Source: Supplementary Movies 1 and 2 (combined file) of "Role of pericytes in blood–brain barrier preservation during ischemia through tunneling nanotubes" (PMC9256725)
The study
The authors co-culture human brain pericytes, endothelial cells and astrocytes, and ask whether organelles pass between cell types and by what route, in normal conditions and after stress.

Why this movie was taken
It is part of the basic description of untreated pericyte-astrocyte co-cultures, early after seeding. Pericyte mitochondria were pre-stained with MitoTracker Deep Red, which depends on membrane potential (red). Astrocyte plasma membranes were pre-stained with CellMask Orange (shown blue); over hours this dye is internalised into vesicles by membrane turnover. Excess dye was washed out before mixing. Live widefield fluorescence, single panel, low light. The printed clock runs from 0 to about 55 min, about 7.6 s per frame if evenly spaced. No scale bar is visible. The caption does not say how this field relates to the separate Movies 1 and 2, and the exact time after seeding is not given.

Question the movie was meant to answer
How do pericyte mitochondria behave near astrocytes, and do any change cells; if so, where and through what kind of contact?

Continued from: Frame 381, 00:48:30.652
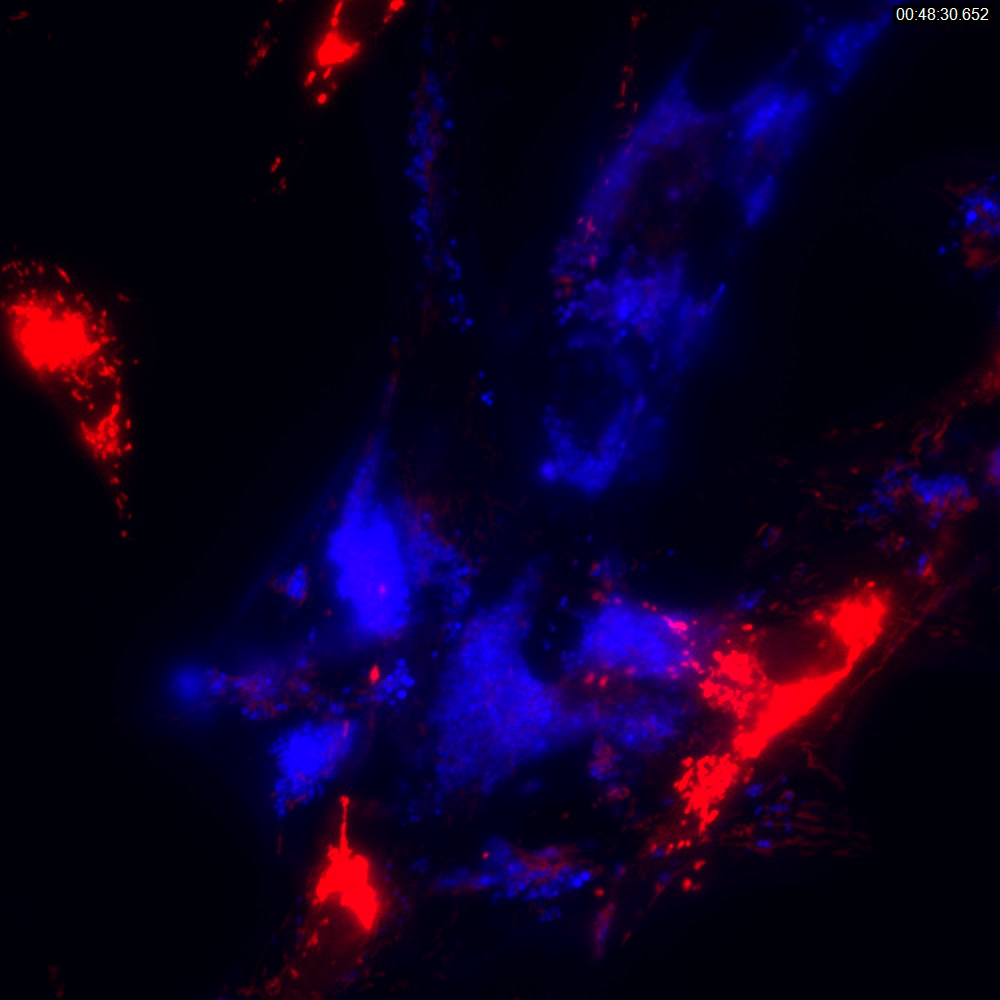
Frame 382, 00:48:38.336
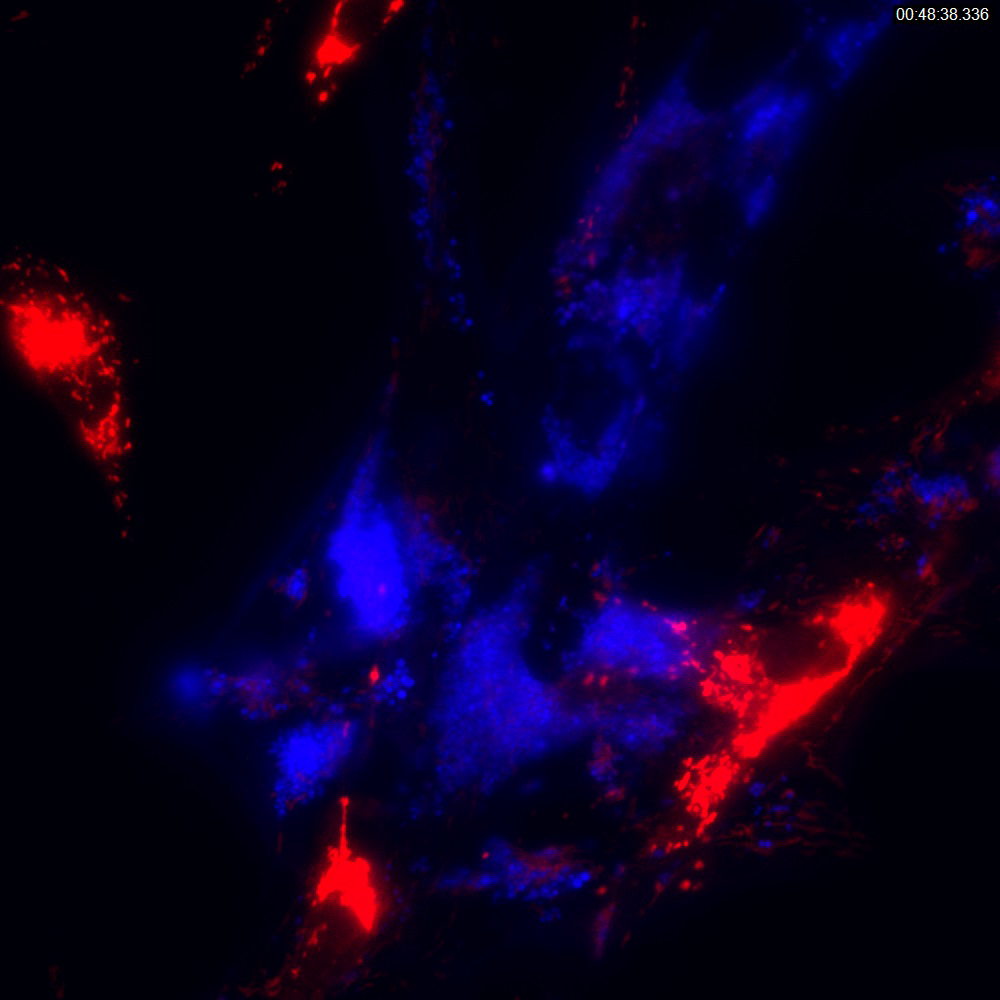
Over less than eight seconds, the pericytes make no clear new delivery or withdrawal. The larger pericyte's mitochondria stay in a compact group at the upper astrocyte's edge, with the trail of dots still pointing back toward its network, so the latest alignment has neither advanced nor recoiled. Its lobes now look like separate rounded bodies, a few of them ring-like. Curled mitochondria are known from stressed cells, but both dyes dim by about 8% across the field at the same moment, which changes how bright bodies look, so I would not infer damage or fission.

The lower pericyte's thread tip holds its position, so its slight withdrawal has paused at least briefly. The candidate handover remains faintly over its astrocyte's edge with the gap open, and the midway mitochondrion and the one within the neighbouring astrocyte's outline also keep their places. This fits tethering, but still cannot show entry.

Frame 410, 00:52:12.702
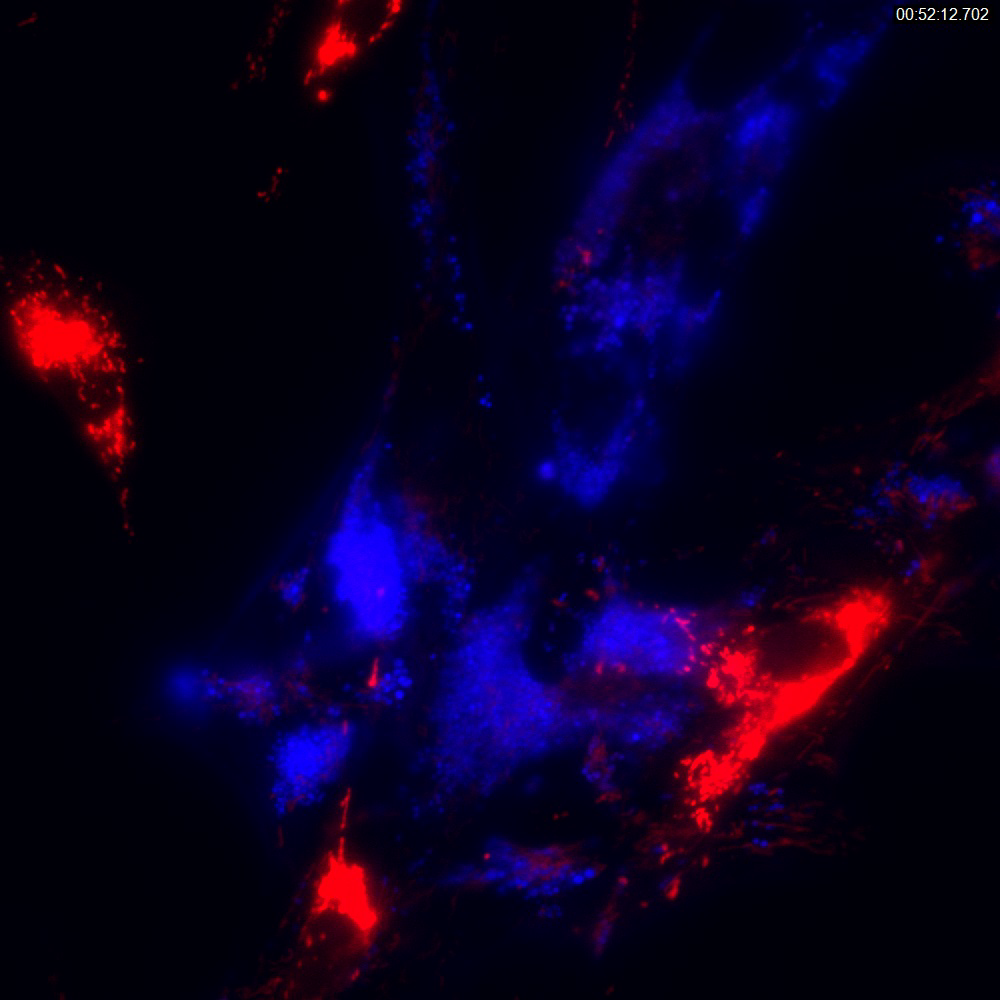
The larger pericyte's mitochondria over the upper astrocyte spread out again: the compact group opens into a hook within about a minute, then becomes a string of small bodies curving along the astrocyte's near edge. Separation of clustered organelles, with or without fission, would explain this. The curve is less direct than the earlier slanting rows, so support for one fixed straight track weakens. Along that astrocyte's lower side, two plump mitochondria move from just outside its border to just inside its outline while the border shifts much less. This is real movement over or into the astrocyte, but overlap is not entry. On its far side, mitochondria shuttle in the gap between cells, their source untraceable.

The lower pericyte's thread parts from the network at its base, so even its main mitochondrial strand now stands apart inside what is presumably one process. A gap between mitochondria is therefore no sign of handover. The candidate, about 20 minutes after detaching, keeps its place while the bright body of the astrocyte draws away beneath it, so it now lies near the edge of that body. Staying put while the astrocyte moves argues for anchoring outside it. The midway mitochondrion stretches into a thin spike late on, yet its base stays put, consistent with tethering plus a local pull.

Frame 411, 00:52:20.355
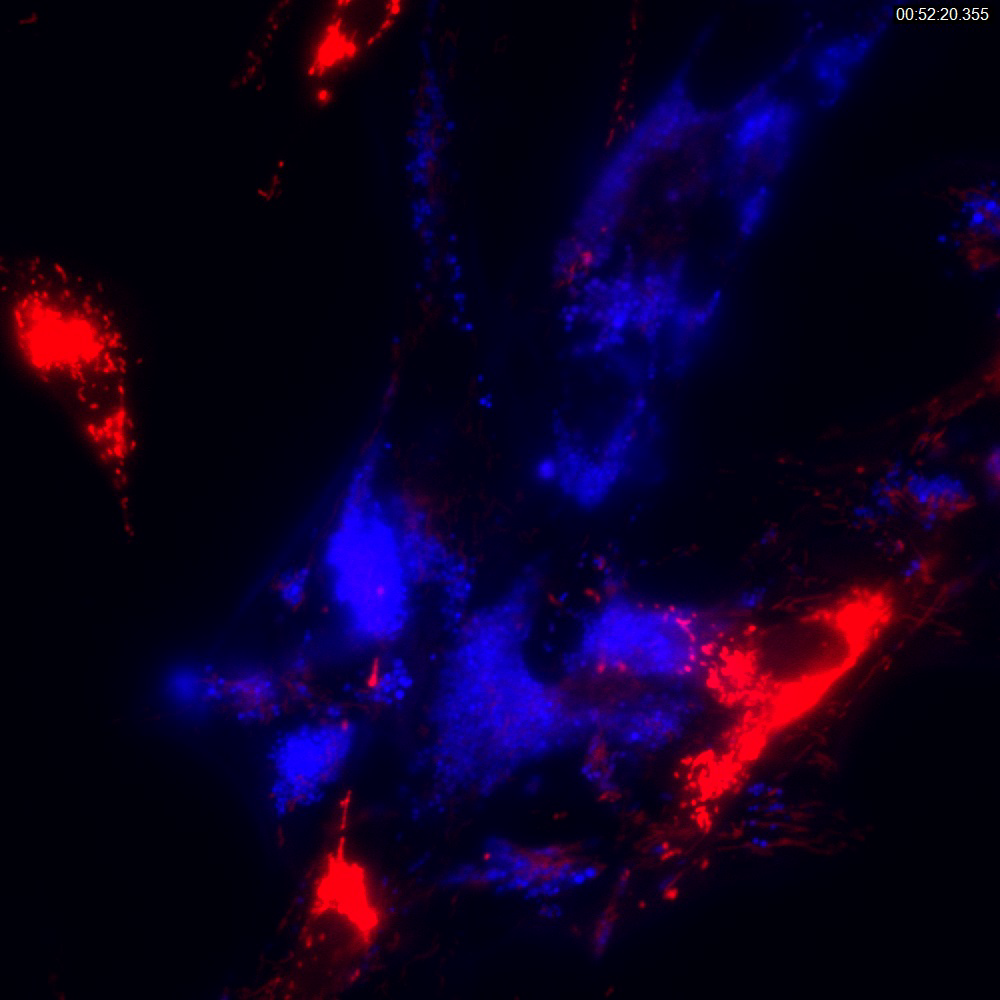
Over less than eight seconds, the pericytes neither deliver nor withdraw any mitochondrion clearly. The larger pericyte's mitochondria keep their curved string along the upper astrocyte's near edge, so that arrangement outlasts one frame, and the pair just inside the astrocyte's lower border stays where it was. The mitochondria in the gap on that astrocyte's far side also persist, their source still unknown.

The candidate handover keeps its place but reads more as a dot than a rod, while the thread, still parted from the network at its base, holds still. The midway mitochondrion keeps its spike and its base, so the local pull, if that is what shapes it, has not yet relaxed.

Both dyes brighten by about 10% across the field in this one frame without sharpening. Rods that look more dot-like in separate places, in the leftmost pericyte's tail and beside the uppermost astrocyte, are therefore not evidence of fission.

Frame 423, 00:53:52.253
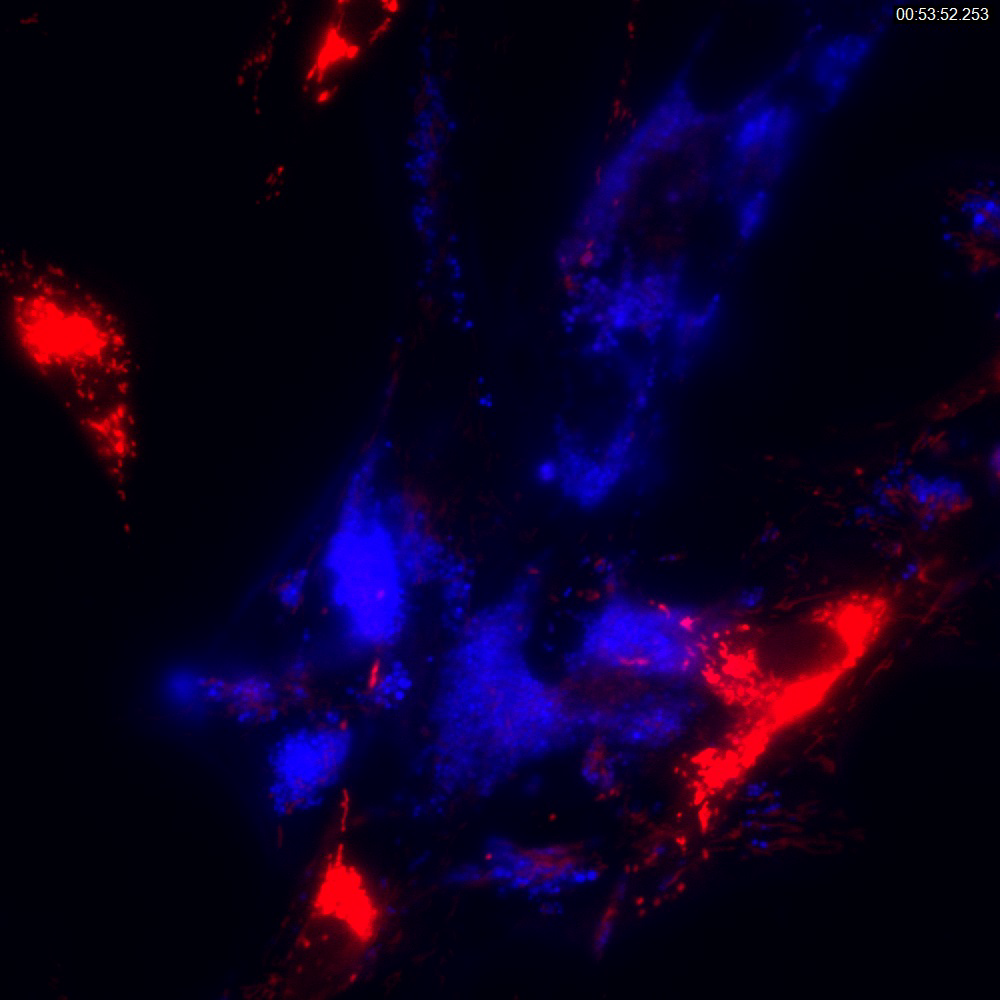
The larger pericyte's mitochondria over the upper astrocyte are rearranging again. Their curved string breaks up within about 45 seconds, and pieces along the upper edge lengthen into short slanting rods. By the end these are more compact, with fewer separate bodies nearest the pericyte. The string was thus another short-lived arrangement, as expected if brief motor pulls and end-to-end contacts alternate. Just inside the same astrocyte's lower edge, the two plump mitochondria draw toward each other and meet end to end, forming one rod along the border. Contact or fusion explains this, since the approach itself is visible.

The midway mitochondrion turns its thin spike into a more evenly thick, slanted rod with its base in place. Matrix flowing into the drawn-out part would explain this, so tethering with a local pull still fits. The lower pericyte's thread tip neither advances nor rejoins the candidate handover, a faint dot about 22 minutes after separating. The candidate keeps its place as the astrocyte's bright body moves away from it, which weakens residence in that cell and does not show entry.

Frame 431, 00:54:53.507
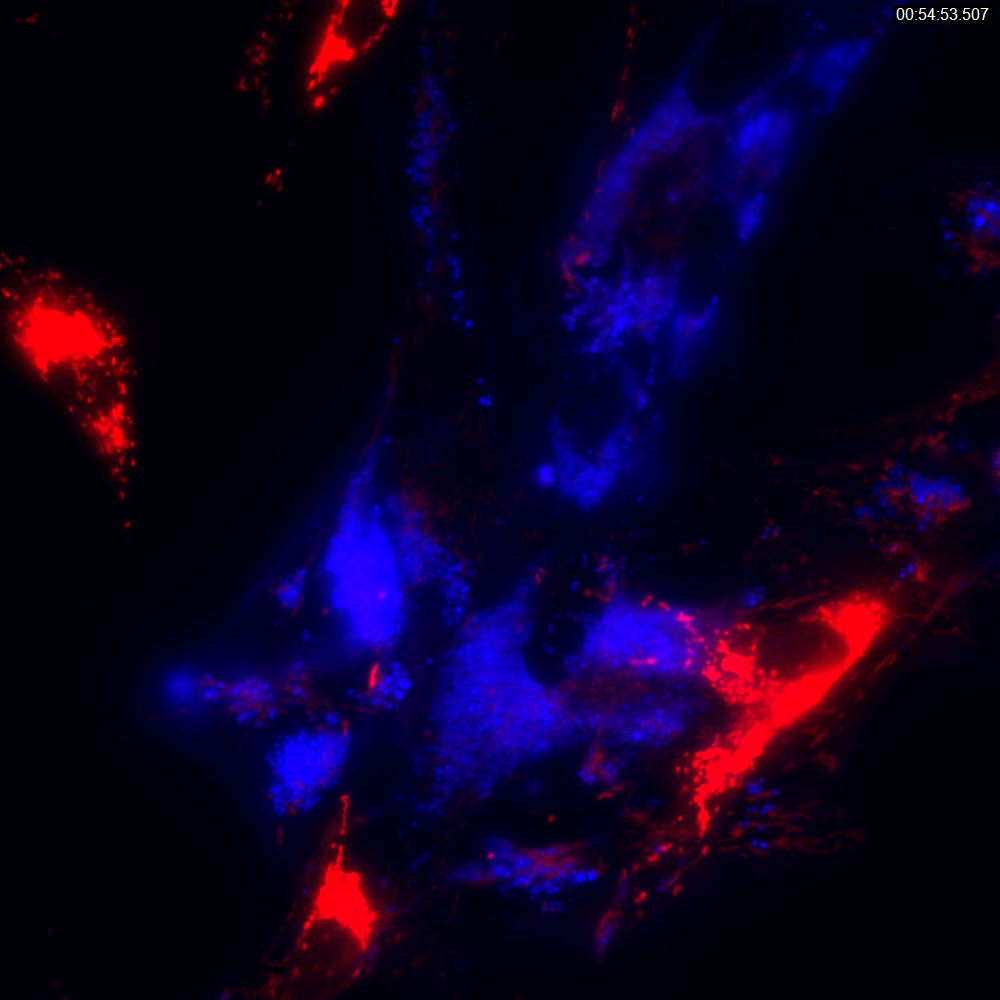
The larger pericyte's mitochondria over the upper astrocyte are spreading along its edges again rather than going deeper. Short slanting rods on the upper edge become a beaded row pointing back to the network. The pair joined along the lower edge stays in contact as a dumbbell-shaped rod for the whole minute, so brief fusion is possible, though touching ends would look the same. On that astrocyte's far side, the mitochondria already in the gap shift by about their own length toward a small CellMask-rich cluster, so this is movement rather than a new arrival.

The lower pericyte's thread still ends in a bead with the gap open. The candidate handover reads as a faint thin rod again, so its earlier dot form was not lasting rounding. It has now stayed apart for about 23 minutes and in nearly the same place, while the bright body of the astrocyte has moved from beneath it. With the midway mitochondrion also holding its place on the old line of the thread, anchoring in a leftover pericyte process is the simpler reading; residence in the astrocyte is not supported, and entry remains unproven.

Beside the uppermost astrocyte, the line of mitochondria still leads back toward the side where its pericyte left.

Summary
Pericytes move mitochondria both ways along thin processes, so organelles can reach astrocyte borders without entering astrocytes. Between 0 and 23 min, the lower pericyte's single-file thread broke up and withdrew, leaving a midway piece and a dot near two astrocytes. Near 28 min it sent a mitochondrion over an astrocyte and took it back within a minute. At 31 to 32 min a rod separated from its tip and stayed apart until 54:53.

The pericyte beside the uppermost astrocyte left the field by about 14 min but stayed linked to it by a line of mitochondria. Two left its retreating base at 5 to 7 min, others joined from 26 min, and mitochondria detected along this line rose from about 5 to 15. The larger pericyte repeatedly aligned, clustered and scattered mitochondria over the upper astrocyte; one rod over another astrocyte returned by 12.5 min. The lowest pericyte rounded up and left the field. Astrocytes migrated, and their CellMask increasingly appeared as puncta, consistent with internalisation. MitoTracker dimmed steadily in several pericytes, including one far from astrocytes. Bleaching is the simplest cause, though partial depolarisation cannot be excluded. Several one-frame changes are brightness steps in both dyes, not biology.

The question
The movie answers this partly. Pericyte mitochondria near astrocytes advance, return, pause and reshape in all three contacts followed. It does not prove that any changed cells. The best single candidate separated at 31 to 32 min and was still apart at 54:53, about 23 minutes later. I rate it low, because it lies on the thread's path, shuttles along that line (40 to 46 min), and keeps its place while the astrocyte's bright body moves away (48:30 to 54:53). The largest accumulation is at the uppermost astrocyte, along a line leading back toward its pericyte, which favours a long shared process. No tube opening, fusion or uptake is visible. Pericyte membranes are unlabelled and widefield cannot separate overlapping cells, so the route remains unknown. Supplementary Movies 1 and 2 appear to be rotated close-ups of the larger and lower pericytes in this field.

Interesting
1. A pericyte whose body is leaving keeps exporting mitochondria, some moving outward from the retreating base (5 to 7 min), then back toward it (17 to 27 min) and out again (38 to 50 min). A retraction process may thus remain a working two-way track. Confidence is high for movement, moderate for one continuous process. Labelling pericyte membrane and tubulin, with 3D imaging, would test it.

2. Dim, thread-like MitoTracker signal gains contrast beside the neighbouring astrocyte (about twofold, 0 to 40 min) and beside the larger pericyte while pericytes dim. Leaked dye may be staining the astrocytes' own mitochondria; in astrocyte-neuron co-cultures, MitoTracker, including Deep Red, reaches neighbours within 30 minutes without mitochondria (PMC13030966). Confidence is moderate. Conditioned medium and a genetically encoded pericyte mitochondrial tag would separate dye from organelle transfer.

3. The lower pericyte's three stranded mitochondria lie near the 0-min thread, and astrocytes slide past two of them. The midway one cycles between compact, teardrop, spiked and rod shapes in place, and a faint band approaches it from the pericyte (45 to 50 min). Anchored process remnants would explain this. Confidence is moderate. Fast 3D imaging with membrane and microtubule labels, plus acute depolymerisation, would test it.

